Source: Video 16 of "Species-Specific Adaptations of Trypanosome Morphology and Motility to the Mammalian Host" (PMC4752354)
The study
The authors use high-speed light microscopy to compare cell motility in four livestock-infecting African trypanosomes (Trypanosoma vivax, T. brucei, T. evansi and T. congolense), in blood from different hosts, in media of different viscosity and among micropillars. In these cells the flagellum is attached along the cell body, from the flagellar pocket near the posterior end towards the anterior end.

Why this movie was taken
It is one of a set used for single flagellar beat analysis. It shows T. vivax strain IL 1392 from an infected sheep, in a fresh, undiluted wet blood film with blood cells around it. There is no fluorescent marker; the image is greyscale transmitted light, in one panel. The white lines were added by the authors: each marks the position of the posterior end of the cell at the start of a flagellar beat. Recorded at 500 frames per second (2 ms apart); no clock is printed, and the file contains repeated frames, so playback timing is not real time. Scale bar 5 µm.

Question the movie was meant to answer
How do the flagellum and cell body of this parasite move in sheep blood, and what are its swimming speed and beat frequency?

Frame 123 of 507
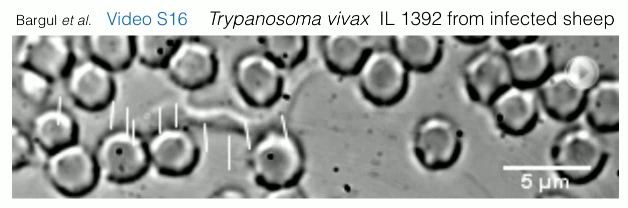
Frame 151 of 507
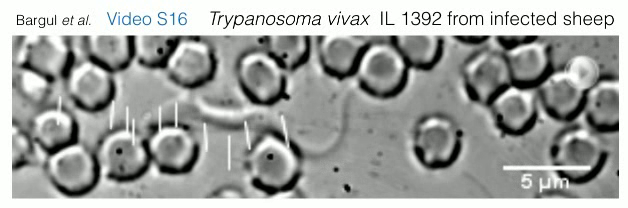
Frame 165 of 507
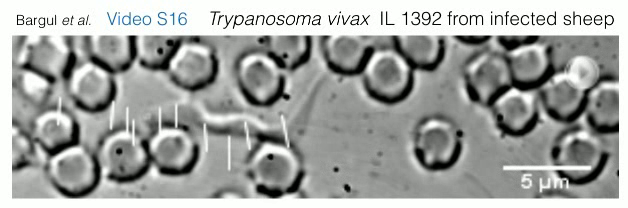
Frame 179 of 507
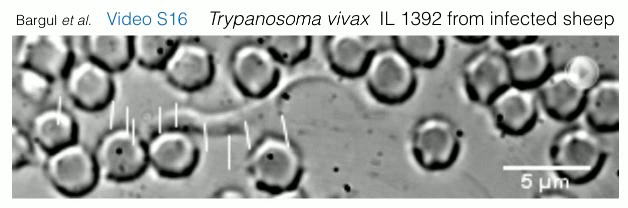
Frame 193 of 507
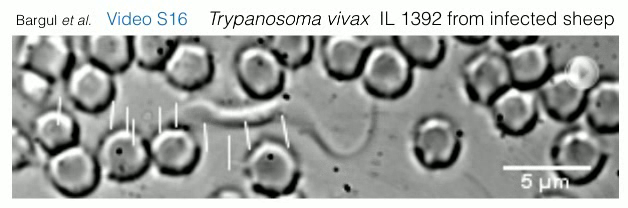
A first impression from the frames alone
A wedge opens and closes at the same beat phase and travels rearward with the bend. Each time the anterior part leans forward, its two edges spread into a wedge with a dark node at its rear (216, 253-259, 315, 357, 402, 459). The wedge closes from the front as the next arch arrives. Its recurrence in phase argues against random defocus. Inference: a twist or out-of-plane bend rides with the planar-looking wave, alternately showing the flagellum and ribbon-like body face-on and edge-on. That would make this a three-dimensional beat that a two-dimensional trace misses.

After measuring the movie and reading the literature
A recurring wedge in one trypanosome's swimming beat
In one swimming parasite the front part turned broad and pale, then narrow and dark, in each of five measured beats, with the pattern running backward along the cell; this suggests movement out of the flat image, but the cause was not tested and a second cell did not show it once per beat.

The first reader saw the front of a swimming Trypanosoma vivax open into a pale wedge with a dark node behind it at one phase of every beat, and inferred a twist riding with the wave. No movie here records depth, so the twist is untested.

Three results count against the strong form. The phase rule is loose: edges were pale in 46 of 80 samples while the contour moved up, but also in 30 of 75 while it moved down. One width measure, ridge to darkest line, did not separate wedge from node. And in the only other cell I could measure, in S10, one place on the anterior body stayed dark or pale for several beats at a time, although the flagellum beat about every 27 file frames. None of the five other movies shows a once-per-beat wedge; three are too faint or obstructed to decide, and the intended negative control, T. congolense, is too faint as well.

What remains is real in this cell. By eye a wedge opens in six of six beats from about frame 206. In five of five measured beats the outer width is 1.2-1.6 times larger where the edge is pale than where it is dark, at like slope. The front node runs backward at about 3 pixels per frame in the two beats where it could be followed. The interval, 72-82 ms, fits the 78 ms beat of Fig 4I. Blur, static ghosts and shading set only by direction fail as explanations.

My reading is that the anterior body and attached flagellum are not round in section and show different sides as the bend passes. The helical attachment in Fig 5A fits. A part tilting out of focus is the main rival, and recurrence in phase does not exclude it. Both put some movement out of the plane, which I hold at 0.75; twist itself at 0.4.

The passages I read and Figs 4, 5 and 6 do not describe the wedge, but the paper already says that these cells rotate along three-dimensional helical paths and that this disturbs two-dimensional measurements. The nearest earlier paper used bright-field focus cues to show rotation in T. brucei. What is new is one cell's per-beat pattern: a new case of a known kind.

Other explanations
1. Phase-locked defocus of a tilted, untwisted part. For: diverging fringe-like lines (364-367, 456-466). Against: the leading edge stays sharp while the trailing edge spreads (263-268). Recurrence does not exclude it. About 0.35; still out of plane.
2. Tapering body and helically attached flagellum seen side by side. For: Fig 5A; long-lasting states in S10. Against: front node moves rearward in 2 of 2 tracked beats. About 0.15.
3. Shading set by direction. Against: a check. About 0.03.
4. Blur, frame blending, codec ghost. Against: checks. About 0.02.
5. Red-cell contact. Tip contact seen, not tested separately. About 0.05 as sole cause.
6. Undulating-membrane fin. Not tested; the source paper says there is none. Under 0.05.

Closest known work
Nearest: PMC3499580 (2012, passages opened): T. brucei, bright-field out-of-focus cues at 500 fps show rotation, about 25 degrees per beat. Same: single-plane focus cues used to infer motion in depth. Differs: T. vivax, and here a pattern within each beat. Left as new: only the per-beat opening in one T. vivax cell.
PMC6737910 (2019, passages opened): multifocal; Leishmania's beat plane oscillates over the beat, implying twist at the base; forward-swimming T. brucei rotates.
PMC12136433 (2025, passages opened): T. brucei model and measurements; roll 2.7 Hz at 20.5 Hz beat.
PMC4752354 (source, opened).
PMC2780783 (bihelical waves): not in the open collection, unread.
PMC8249298, PMC6023239 (sperm): abstracts only.

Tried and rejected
Threshold masks merged the cell with red cells. The first ridge trace lost the contour in 262-272; an anchored trace replaced it. Ridge-to-darkest-line distance did not separate wedge from node; outermost-edge width did, though that script stopped at beat 6. The S10 period of dark-edge depth (about 74 file frames at two columns) differs from the roughly 27-frame beat, so I withdraw S10 as a repeat.

